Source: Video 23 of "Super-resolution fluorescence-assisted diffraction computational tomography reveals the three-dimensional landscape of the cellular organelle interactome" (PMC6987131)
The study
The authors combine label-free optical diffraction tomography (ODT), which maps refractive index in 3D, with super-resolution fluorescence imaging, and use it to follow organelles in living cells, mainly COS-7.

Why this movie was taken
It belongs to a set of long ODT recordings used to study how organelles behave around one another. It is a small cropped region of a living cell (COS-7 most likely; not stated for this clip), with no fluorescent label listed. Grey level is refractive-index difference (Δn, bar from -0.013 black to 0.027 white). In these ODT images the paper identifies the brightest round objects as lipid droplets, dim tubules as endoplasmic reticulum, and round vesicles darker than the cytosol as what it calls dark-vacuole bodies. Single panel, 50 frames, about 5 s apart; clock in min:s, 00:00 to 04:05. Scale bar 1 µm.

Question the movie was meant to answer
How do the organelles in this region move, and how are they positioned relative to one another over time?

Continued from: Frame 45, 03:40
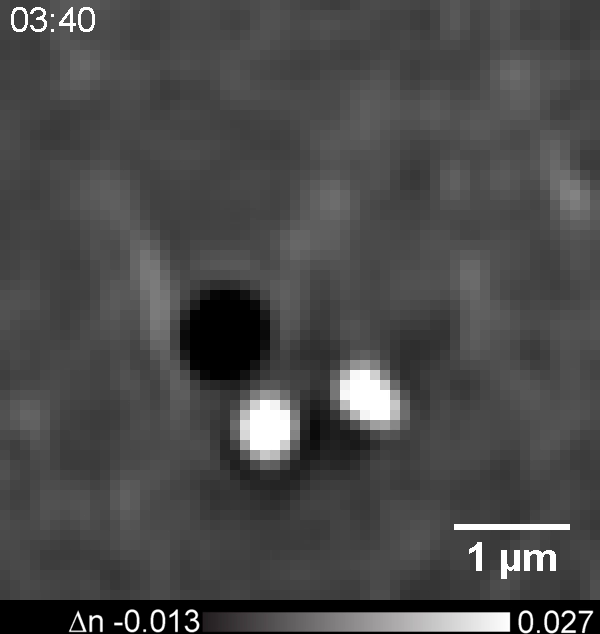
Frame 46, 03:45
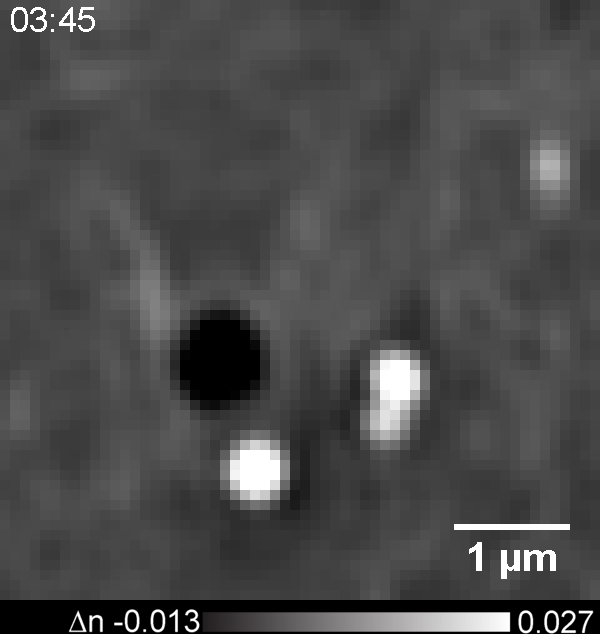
The dark-vacuole body and larger lipid droplet loosen their contact but keep travelling the same way. The vacuole body shifts about 0.2 µm, while the droplet leads by moving nearly 0.4 µm. Their centres are now about 1.0 µm apart, up from 0.9 µm, with a cytosol-like gap between them. The vacuole body cannot be pushing a droplet that is pulling ahead; a stretching membrane tether, or separate drives along one path, fits better. Whether this is true separation needs later frames.

The smaller droplet and third particle are resolved as two again, about 0.4 µm apart and turned roughly 60°. They had therefore not fused; overlap in depth or focus explains the single body at 03:35. The pair moves about 0.2 µm away from the larger droplet, a different heading from the vacuole group, so shared flow is unlikely.

The possible ER strand stays put as the vacuole body slides along it. Until now the strand had edged sideways whenever the vacuole body did, about half as far, so the two may be loosely coupled across their line of contact but are not fixed together along it.

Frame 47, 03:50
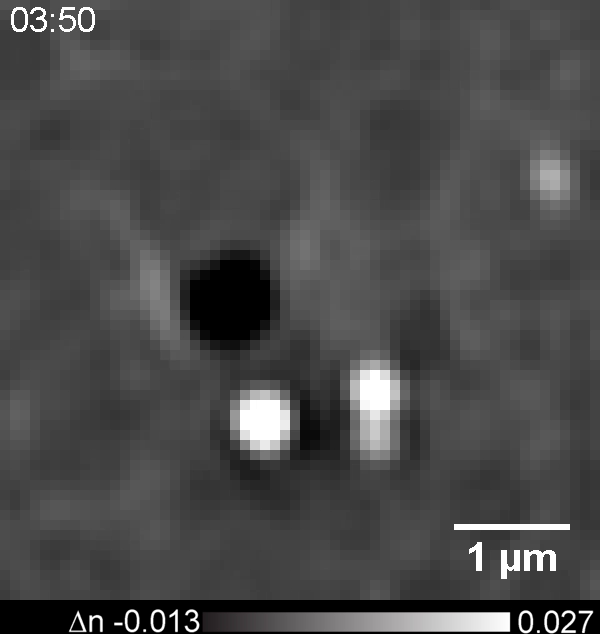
The dark-vacuole body and larger lipid droplet reverse together. The droplet led the previous step, but now the vacuole body leads, moving back about 0.5 µm while the droplet follows by 0.4 µm. A link pulled from either end, or both riding the same moving ER, would explain this better than pushing. Their centres stay about 1.1 µm apart, with a gap of roughly 0.4 µm. Known contact-site proteins bridge only tens of nanometres, so direct adhesion is now unlikely; any link would need intervening membrane, such as an unresolved ER tubule. Separate motor drives remain possible.

The smaller droplet and third particle move about 0.2 µm toward the larger droplet, still about 0.4 µm apart and turning slightly. This heading differs from the vacuole group's, so one uniform flow cannot carry everything, but the droplets close from 1.4 to 1.0 µm.

The vacuole body slides back along the possible ER strand, which largely holds its place, so the strand may be a neighbour or guide rather than a fixed attachment.

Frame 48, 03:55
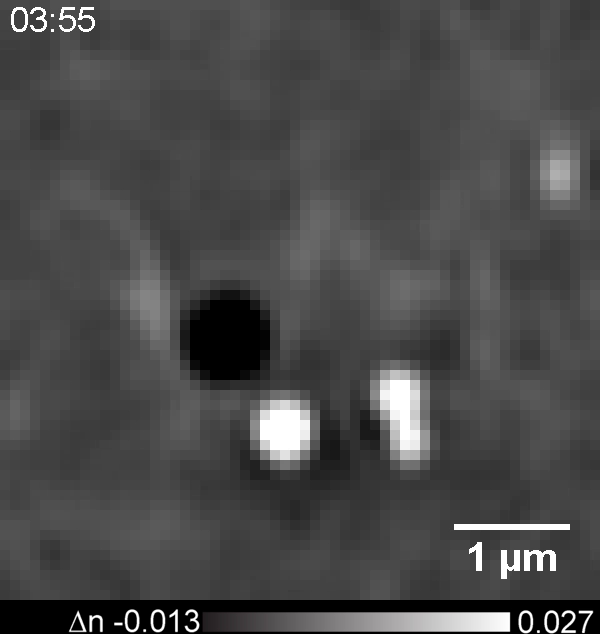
The dark-vacuole body reverses again and moves back toward the larger lipid droplet, by about 0.3 µm, while the droplet shifts about 0.2 µm mostly sideways. Their spacing narrows from 1.1 to just under 1.0 µm but still leaves a gap of about 0.3 µm, so renewed contact is not shown. Repeated out-and-back steps without escape fit a slack, stretchable link, or a vesicle moved alternately by opposing motors. It again slides beside the possible ER strand, which hardly moves, supporting the strand as a neighbour or guide.

The smaller droplet and third particle move 0.2–0.3 µm in nearly the same direction as the larger droplet, keeping the two original droplets about 1.0 µm apart. The droplets may therefore share moving ER or a local cytoplasmic drift that the vacuole body does not simply follow. The third particle brightens sharply, probably by coming into focus, since lipid loading would be far slower. High index now bridges it to its partner, but their elongated outline and nearly unchanged spacing, about 0.45 µm, argue against fusion.

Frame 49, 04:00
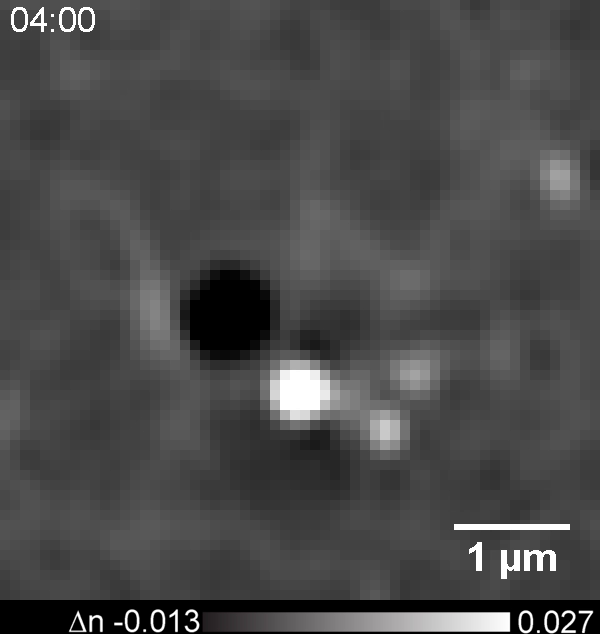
The dark-vacuole body and larger lipid droplet move together again. The vacuole body retreats about 0.2 µm from where the droplet lay, and the droplet shifts about 0.35 µm, partly following and partly swinging around it. Their spacing stays near 0.95 µm with a gap of about 0.3 µm, so the coordination does not depend on direct contact. A slack membrane link or shared moving ER fits, though neither is seen. The possible ER strand again barely moves.

The smaller droplet and third particle are clearly two bodies, about 0.55 µm apart, which confirms that the bridge at 03:55 was not fusion. Their axis turns about 40°, and both dim sharply while the larger droplet stays bright. Lipid breakdown could hardly act so fast, so the pair probably tilted or moved out of focus, or blurred through motion. A faint strand now runs from the larger droplet toward the nearer particle. It could be an ER tubule joining them, or just an out-of-focus or motion trail.

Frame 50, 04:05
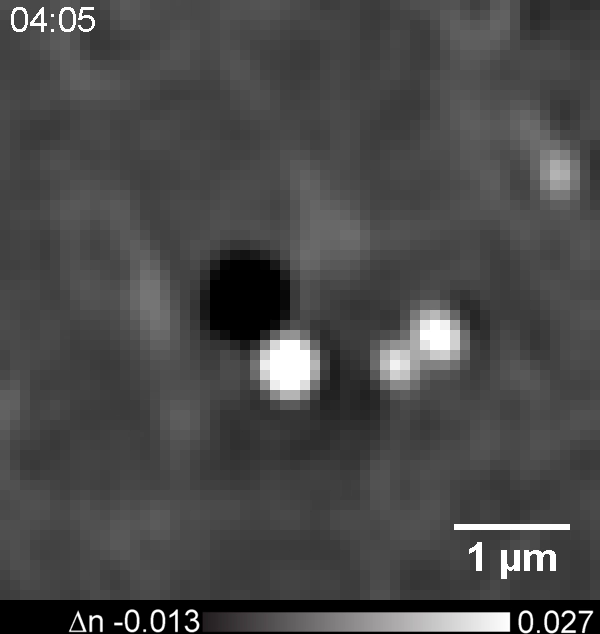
The dark-vacuole body and larger lipid droplet come back together, so the gap that opened at 03:45 was a reversible loosening rather than a lasting separation. They move 0.2 and 0.25 µm along converging paths, and their centres close from 0.95 to about 0.7 µm, the same spacing as when they first docked. Recapture by a slack link, such as shared ER, fits, but confinement in a crowded space could do the same; molecular contact remains unproven.

The smaller droplet and third particle shift about 0.4–0.55 µm in roughly the same direction, so shared ER movement or local drift may carry the whole group, though unevenly. The pair turns about 25°, returns to 0.45 µm spacing and brightens, confirming that its dimming was focus or motion, not lipid loss. Clear cytosol now replaces the strand toward the larger droplet, weakening the idea of a stable ER bridge there.

Overall, these organelles remain distinct, with loose, changeable associations rather than fusion.

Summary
Lipid droplets store neutral lipid, and dark-vacuole bodies are vesicles with dilute contents. In this region both kinds of organelle move in short, reversible steps and form changing groups. Two droplets start 1.9 µm apart (00:00). The smaller moves in bursts (around 00:20, 01:10, 02:30 and 03:10), repeatedly meeting and leaving the larger without evident fusion. A dark-vacuole body crosses the region from 00:40. It, or a similar one, reverses at 01:30, then runs about 2.3 µm in 10 s to dock against the larger droplet (01:40). Opposing microtubule motors probably drive such runs, as they do for other vesicles (PMC10662051), though moving ER could pull them.

The docked pair stays 0.7–0.8 µm apart, centre to centre, until 03:35 while the contact point rocks to and fro around the vacuole body. It loosens to about 1.1 µm (03:50) and closes again (04:05). A third lipid particle joins at 02:05 and later travels with the smaller droplet, separating and rejoining (03:00–03:10). A flexible link, shared ER or crowding could hold these groups together. The background meshwork shows no matching drift, so flow through the whole region is unlikely.

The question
The movie answers this partly. Motion and relative position are clear: the smaller droplet moves in bursts, the larger usually moves less (typical 5 s step 0.13 against 0.20 µm, but 0.7 µm at 01:40–01:45), and the vacuole body makes fast runs before docking (00:40–01:40). The vacuole body and larger droplet then stay neighbours for about 2 min 25 s, with a loosening at 03:40–04:00. Frames 01:40, 02:25, 03:40 and 04:05 show this well. The droplets come close and part repeatedly (01:05–01:10, 02:20–02:25), remaining distinct.

The cause is not resolved. Microtubules are not visible, the strands are only probably ER, one plane hides depth, and 5 s sampling misses or blurs fast steps. Apparent contact is therefore not proof of a molecular contact site.

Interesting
1. The vacuole–droplet pair pivots, loosens and closes again. After docking, their steps are correlated (about 0.65), while the smaller droplet's steps follow neither. A strand beside the vacuole body also shifts sideways with it, about half as far, though the vacuole body slides along it. This suggests a mobile tether or intervening ER. I am confident of the association, but not of a tether. Lipid droplets exchange lipid with the ER and lysosomes through contacts (PMC9527339), so label ER and late endosomes or lysosomes, record faster in 3D, compare with chance encounters, then deplete candidate tethers.

2. The smaller droplet and third particle repeatedly return to about 0.4–0.45 µm spacing, after splitting (03:00–03:10) and after overlapping (03:35–03:45). They could share an ER attachment or a droplet–droplet contact. Pairing is fairly certain, its cause is not. Neutral-lipid and ER dyes with fast 3D imaging would test it, and photobleaching one droplet's lipid would test exchange.

3. The vacuole body ends within about 0.1 µm of its 01:40 docking position after excursions of up to about 0.7 µm, and the larger droplet about 0.3 µm from its start after excursions of up to 1.2 µm. A local cage or elastic anchoring could do this, but so could chance; confidence is low. Longer tracking, displacement analysis and nocodazole or actin inhibitors would help.

